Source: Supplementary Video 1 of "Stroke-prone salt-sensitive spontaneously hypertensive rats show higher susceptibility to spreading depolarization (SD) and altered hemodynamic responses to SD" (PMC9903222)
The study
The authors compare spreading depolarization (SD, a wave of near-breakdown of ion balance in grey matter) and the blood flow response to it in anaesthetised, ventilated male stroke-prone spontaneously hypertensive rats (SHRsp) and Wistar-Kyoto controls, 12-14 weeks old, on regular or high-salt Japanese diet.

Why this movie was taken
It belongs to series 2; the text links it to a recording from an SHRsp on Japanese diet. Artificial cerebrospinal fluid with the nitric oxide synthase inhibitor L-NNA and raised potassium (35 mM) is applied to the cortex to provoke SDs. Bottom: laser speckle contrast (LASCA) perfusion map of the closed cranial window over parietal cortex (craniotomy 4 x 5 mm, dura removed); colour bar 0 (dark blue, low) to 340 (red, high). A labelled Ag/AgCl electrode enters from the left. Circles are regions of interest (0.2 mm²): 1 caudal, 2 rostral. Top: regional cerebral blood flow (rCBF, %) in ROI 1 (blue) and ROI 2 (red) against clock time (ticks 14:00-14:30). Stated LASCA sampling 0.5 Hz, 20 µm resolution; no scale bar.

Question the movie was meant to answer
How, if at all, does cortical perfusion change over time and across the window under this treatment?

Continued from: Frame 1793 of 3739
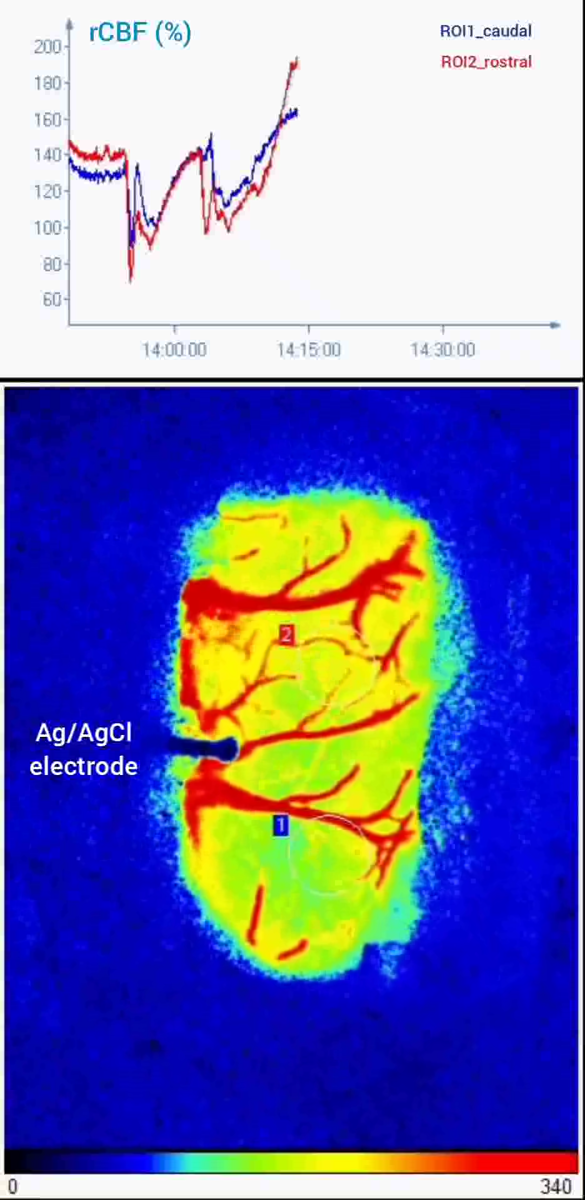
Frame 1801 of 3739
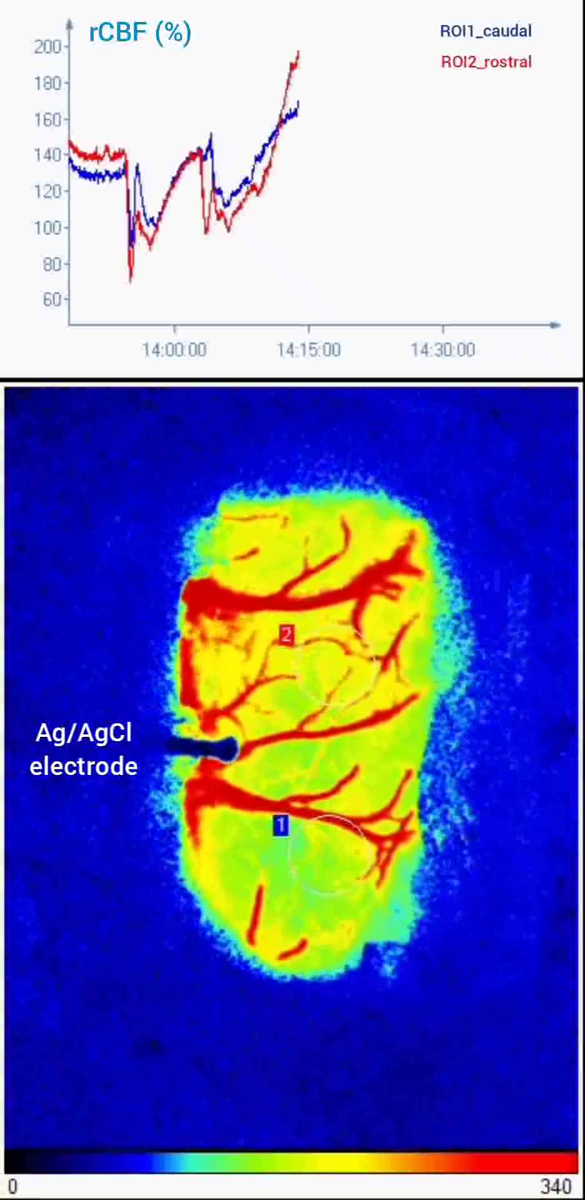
The cortex stays strongly dilated, with perhaps a slight further gain in flow over these several seconds. The rostral region edges from about 192% to 197% and the caudal region from about 164% to 169%, so the flattening I described may have been only a pause. These steps are barely larger than the traces' usual jitter. The pial arcade across the rostral core and the slightly lower-flow patches around it are otherwise unchanged.

Arteriolar tone therefore probably remains low, with the rostral excess of nearly 30 points still favouring locally stronger dilation where constriction had been deepest. If the small upticks are real, their similar size and timing would suit a brief rise in perfusion pressure added to that local hyperaemia, but too little time has passed to tell. No low-flow patch or front has appeared, so flow gives no sign of another spreading depolarization.

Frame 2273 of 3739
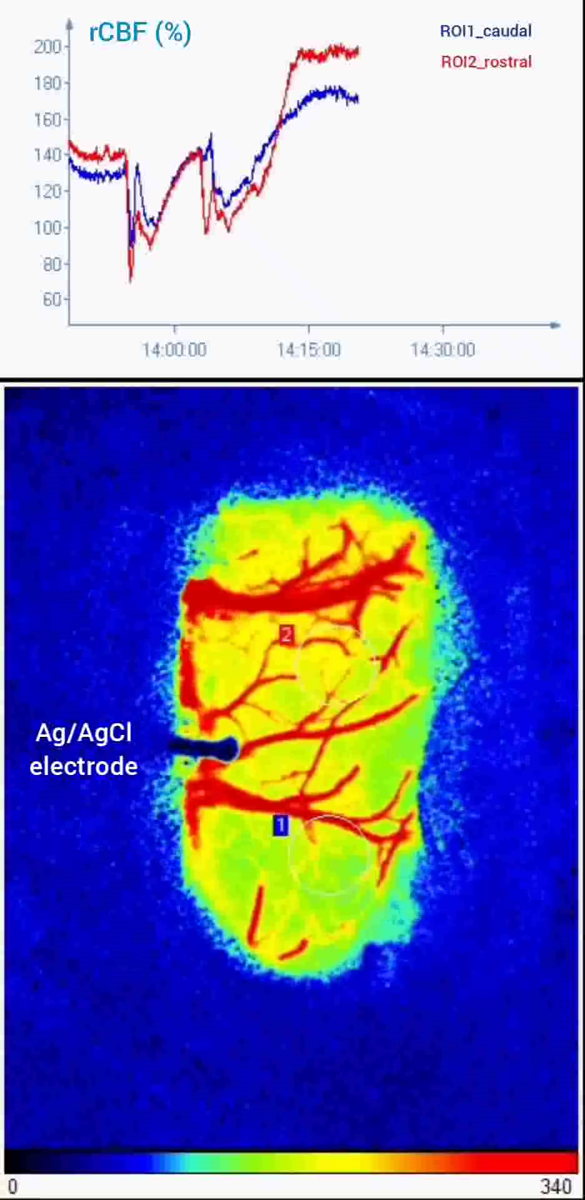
The cortex is in sustained hyperaemia, with the rostral region at a steady low tone while dilation still spreads through the tissue between the middle and caudal pial vessels. Over nearly seven minutes the rostral region stays near 195-198%, so the flattening was no mere pause there. The caudal region creeps from about 169% to 176%, then eases to about 171%. Flow between the two vessels climbs by about 30% to nearly half above its first plateau, its low-flow patches fill, and fine pial branches emerge there and into the caudal region. The rostral pial trunk broadens and its side branches strengthen as the rostral strip gains flow too.

The hyperaemia is now greatest along the central band that constricted hardest in the first wave. So long a plateau fits poorly with reactive hyperaemia driven only by metabolites left from earlier waves, which should wane; persistent dilator signalling or impaired autoregulation is more likely. Raised perfusion pressure is a weak explanation, because flow in the rostral electrode-side margin and the middle of the opposite flank falls by about 10% while the centre rises. The slight late caudal fall has no rostral counterpart, suggesting tone may be returning locally. No front or low-flow core appears, so flow shows no further depolarization.

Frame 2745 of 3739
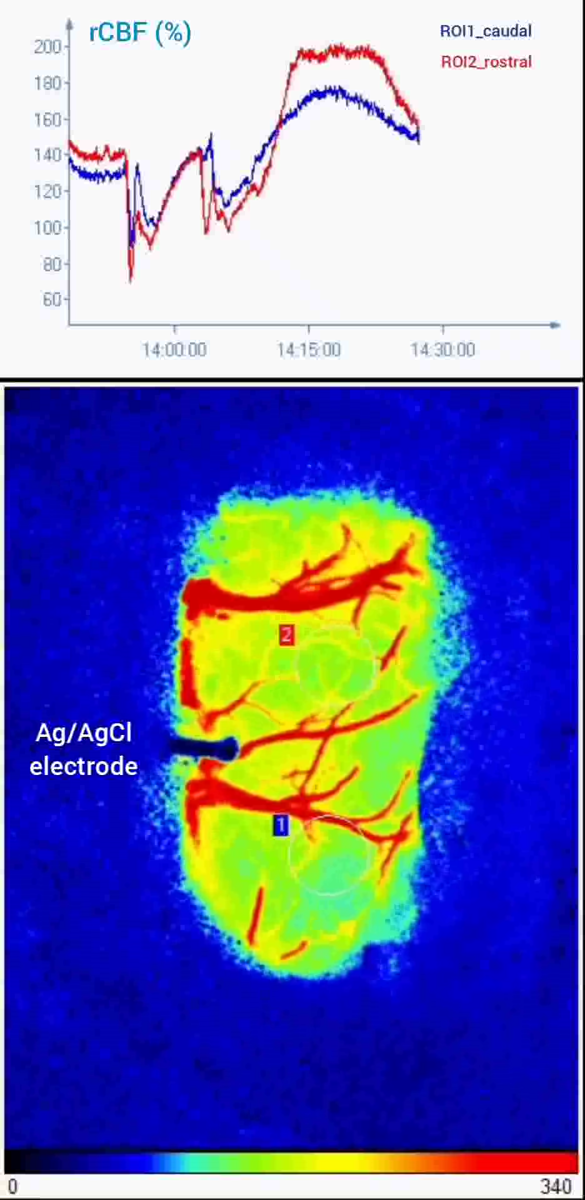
The cortex is giving up its hyperaemia as arterioles regain tone, starting caudally and at the flanks and then spreading to the rostral core, while one central territory stays dilated. Over nearly seven minutes, the caudal region falls steadily from about 171% to 149%, so the slight late fall I noted was the start of a real decline. The rostral region holds near 195% for the first minute or two, then drops faster to about 156%, losing most of its excess. Its fine pial arcade fades, while lower-flow patches form within the caudal region and toward the flank opposite the electrode. Tissue between the middle and caudal pial vessels does not follow: its flow edges up to about 50% above the first plateau, and the vessel bridging them stays prominent.

The different onsets, rates and even directions favour local withdrawal of dilation, probably with constriction re-emerging under nitric oxide synthase blockade and high potassium. A fall in blood pressure could add to the decline but would not explain a territory that holds its flow. The slow change, without a front, does not look like another spreading depolarization, and both regions remain above their plateau before the first wave.

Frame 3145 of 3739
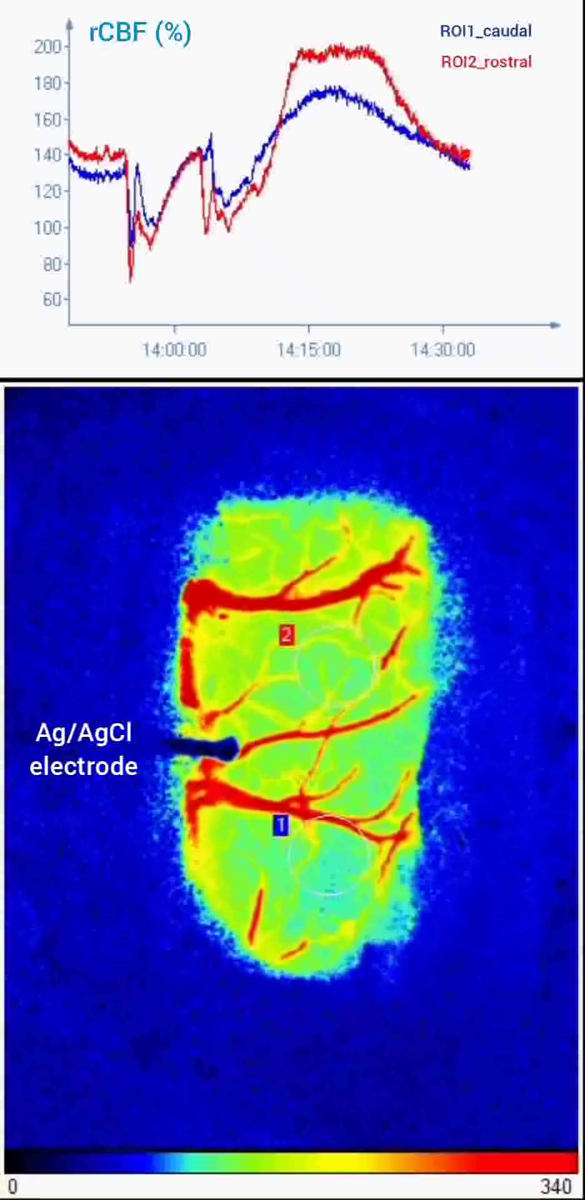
The cortex has come back down to roughly its pre-wave perfusion, as arterioles regain the tone they lost during the long hyperaemia. Over about five and a half minutes the rostral region falls from about 156% to 140%, slowing until it is nearly level after 14:30. The caudal region declines almost linearly from about 149% to 134%. They briefly converge near 142%, then the rostral region regains its small lead, close to the original values of about 140% and 129%.

Tissue between the middle and caudal pial vessels is the last to let go: it stays about half above its first plateau until nearly 14:29, then loses most of that excess. Lower flow spreads gradually through the parenchyma opposite the electrode and in both regions, while tissue on the electrode side stays better perfused. Side branches of the rostral pial trunk narrow or fade, consistent with reduced inflow.

The rostral levelling suggests that dilation is ending at a similar set point rather than tipping into oligaemia, though caudal flow is still falling. The late, separate fall between the vessels favours local fading of dilator signals over lower blood pressure alone; recovering autoregulation could contribute. No front or abrupt drop indicates another depolarization.

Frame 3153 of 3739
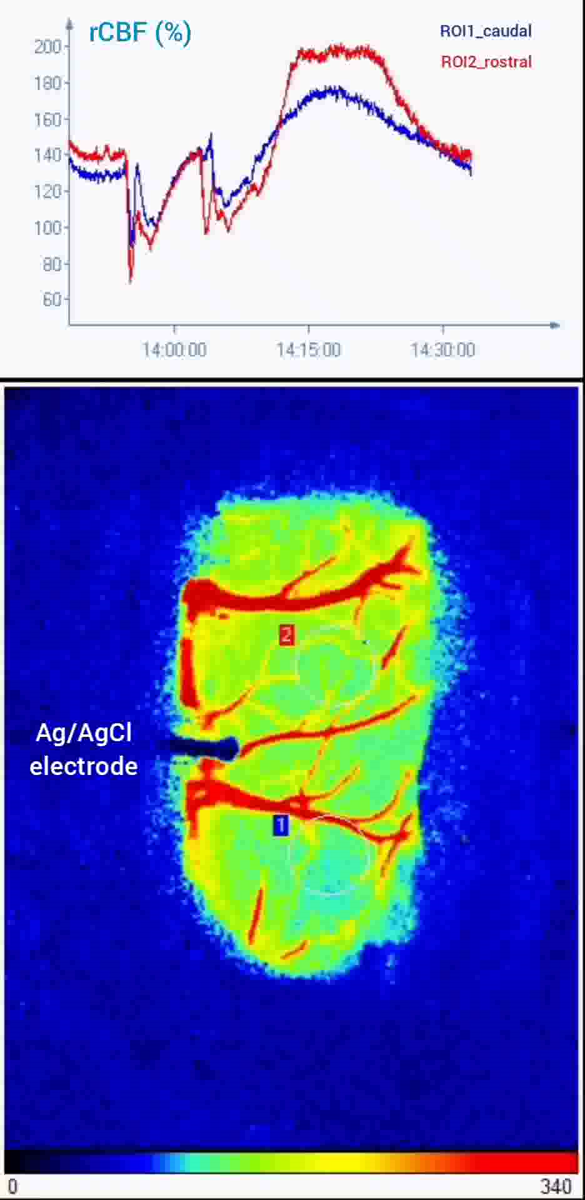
The cortex did not change clearly over these several seconds, and its arterioles are probably holding close to the tone they had before the first wave. The rostral region stays near 140%, while the caudal region ends slightly lower, at about 130% against 134% before. That step is close to the trace's usual jitter, but it follows the existing decline and brings caudal flow back to about its original 129%. The parenchyma and pial branches keep the same pattern, with the lowest flow still in the caudal region and toward the flank opposite the electrode; small differences in texture are no larger than frame-to-frame variation.

If the caudal dip is real, tone there is still rising while the rostral cortex has levelled, which would favour local control over a shared fall in blood pressure. The interval is too short to tell whether caudal flow will stop at this level or undershoot it. No low-flow front suggests a new depolarization.

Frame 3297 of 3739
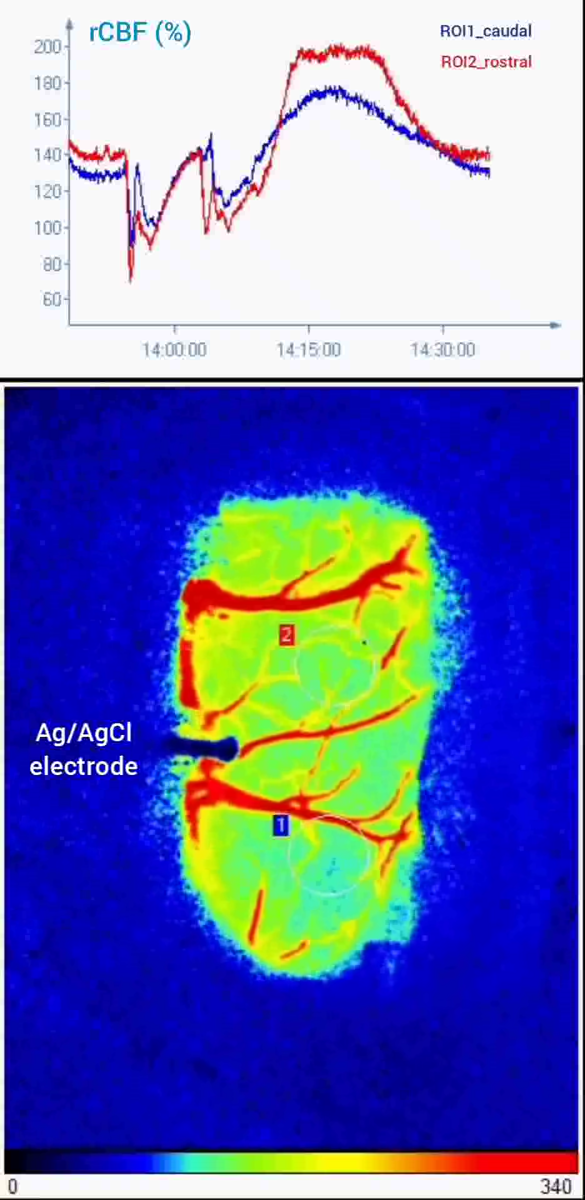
The cortex has settled back to its pre-wave perfusion, with arteriolar tone now probably steady in both regions. Over about two minutes the rostral region stays near 140%, while the caudal region stops falling and levels at about 131%. The last caudal dip was therefore mostly jitter at the end of the decline, not the start of an undershoot. The gap of about nine points seen before the first wave is back, and the parenchyma keeps its pattern, with the lowest flow still caudally and toward the flank opposite the electrode. Only the tissue between the middle and caudal pial vessels keeps a small excess, still fading.

Two regions that dilated to different degrees have each returned close to their own starting level, which suggests that tone is again held at a local set point rather than drifting into oligaemia. A stable blood pressure would also help. No low-flow front has appeared for about 25 minutes since the limited one on the electrode side; either the potassium stimulus has weakened or the tissue has become less excitable, but flow alone cannot say which.

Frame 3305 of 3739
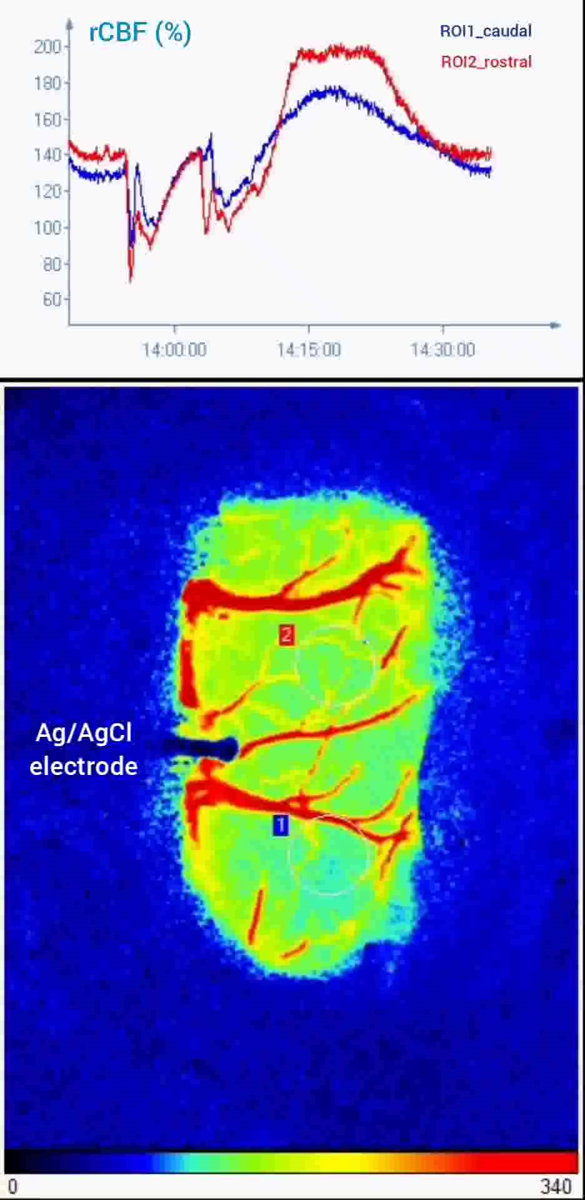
The cortex did not change measurably over these several seconds, so arteriolar tone is probably still steady in both territories. The rostral region remains near 140% and the caudal one near 131–132%, with their gap of about nine points intact. The pial branches keep their calibre and signal, and the lowest microvascular flow still lies caudally and toward the flank opposite the electrode. Slight differences in the caudal parenchyma on the electrode side are no larger than frame-to-frame variation.

This adds only a little support for the return to a stable level, since an interval this short could not reveal a slow drift into oligaemia. It could have caught the start of another steep constriction like the first two, but no low-flow patch has opened in the core where those were deepest. Flow therefore gives no sign of a new spreading depolarization, though it cannot show whether the neurons are still excitable.

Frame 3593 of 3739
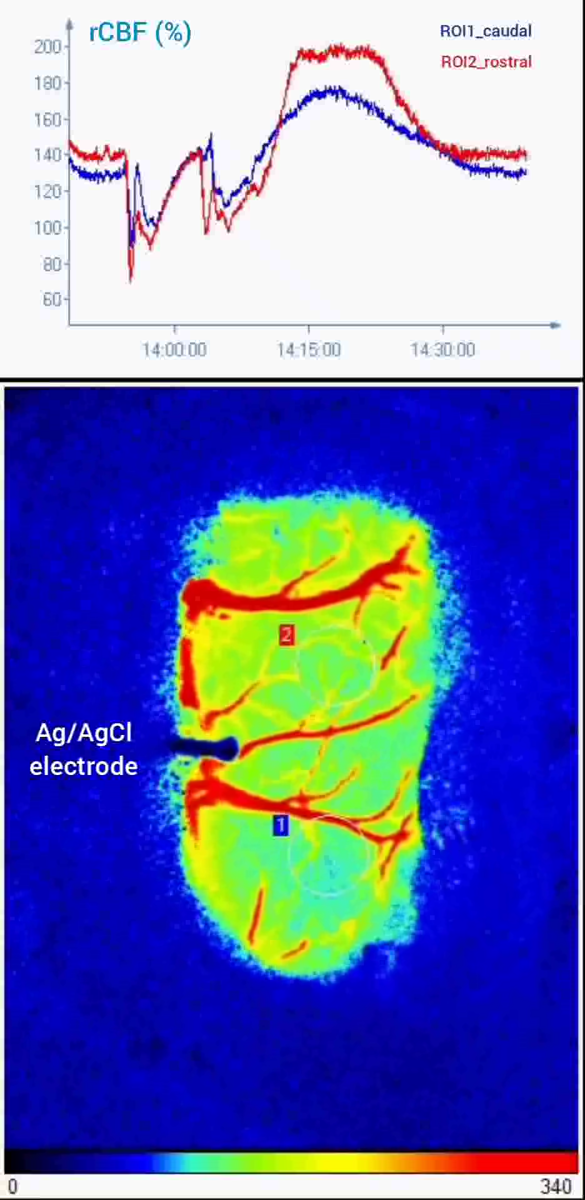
The cortex holds its arteriolar tone steady, and caudal flow finishes settling at its pre-wave level. Over nearly four minutes by the movie's clock, the rostral region stays near 140% and the caudal region eases at most a point or two, to about 130%. The pial branches and the lower-flow parenchyma, caudally and toward the flank opposite the electrode, keep their pattern.

This longer plateau is better evidence than the last few seconds against a continuing slide. In other work, spreading depolarization in healthy cortex is typically followed by a long-lasting moderate oligaemia (PMC11772491); neither region falls below its pre-wave level here, even though nitric oxide synthase is presumably still inhibited. Constrictor and dilator influences are therefore probably balanced again at each region's own set point, with a steady blood pressure helping. About half an hour after the last travelling constriction, the limited one on the electrode side, no new low-flow core has opened. The return of perfusion still does not tell us whether the neurons recovered.

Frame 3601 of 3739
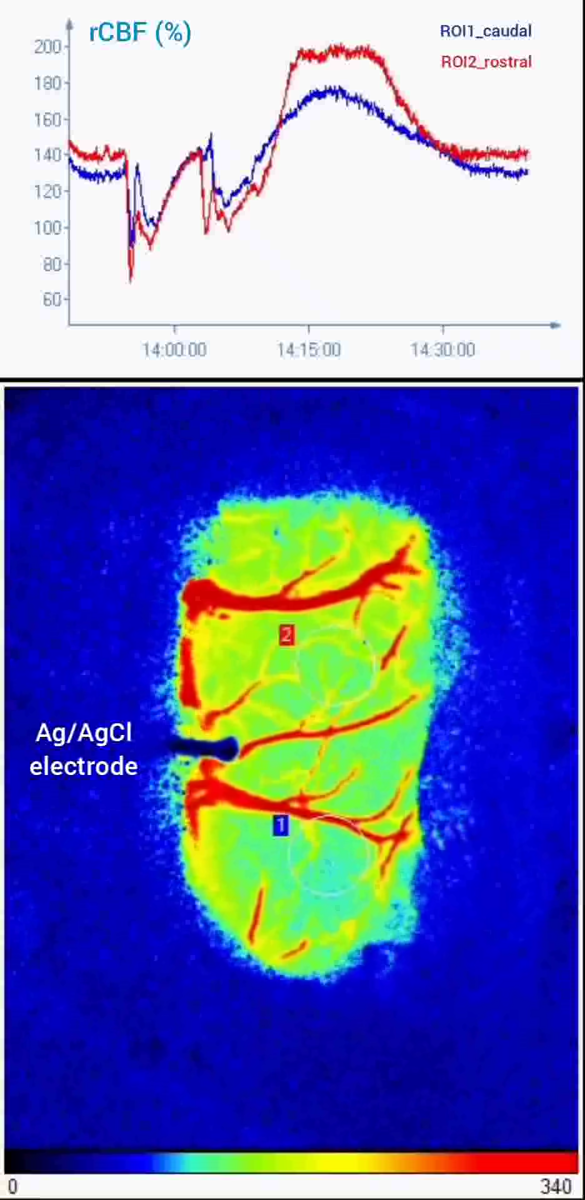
The cortex did not change measurably over these several seconds, so arteriolar tone is probably still holding at the level each region had before the first wave. The rostral region stays near 140% and the caudal one near 130%, with their gap of about ten points intact. The pial branches keep their calibre and signal, and small differences in the parenchyma around and between them are no larger than frame-to-frame variation.

So short an interval adds almost nothing to the evidence from the preceding minutes of plateau. It shows only that no steep constriction has begun: the first two started as abrupt drops in or beside the rostral region, the third as a patch of low flow in caudal tissue on the electrode side, and perfusion in both places remains even. Flow gives no sign of a new depolarization, but it cannot show whether the potassium stimulus has weakened or the tissue has become less excitable.

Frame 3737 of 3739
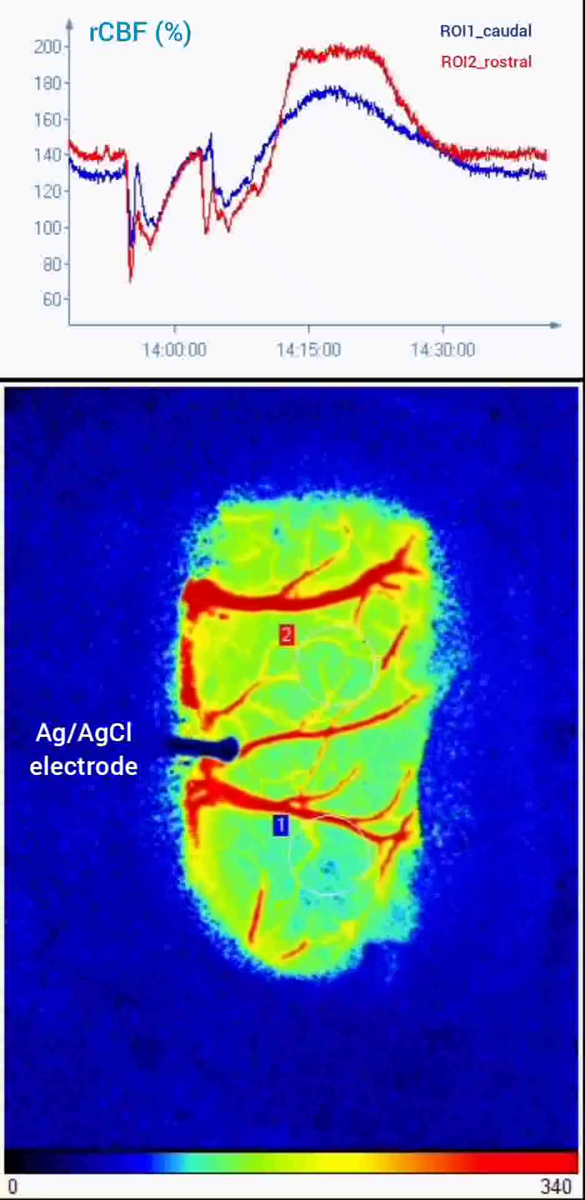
The cortex ends the recording with its arteriolar tone essentially steady, having returned from three travelling constrictions, the last confined to the electrode side, and one long hyperaemia to each region's own starting level. Over about two more minutes the rostral region stays near 140%, and the caudal region remains near 129-130%.

A few small spots of lower flow stand out within the caudal region in the last frame. The caudal trace shows no matching drop, so they may be speckle noise or slight local tone. Scattered low spots there did precede the caudal fall in the first wave, but the rostral core, constricted in both of the larger events, stays evenly perfused.

The lasting plateau supports a restored balance between dilators and constrictors, probably with nitric oxide synthesis still inhibited. About half an hour without another travelling fall suggests a weaker stimulus or reduced excitability, but flow alone cannot separate these or show whether neurons recovered.

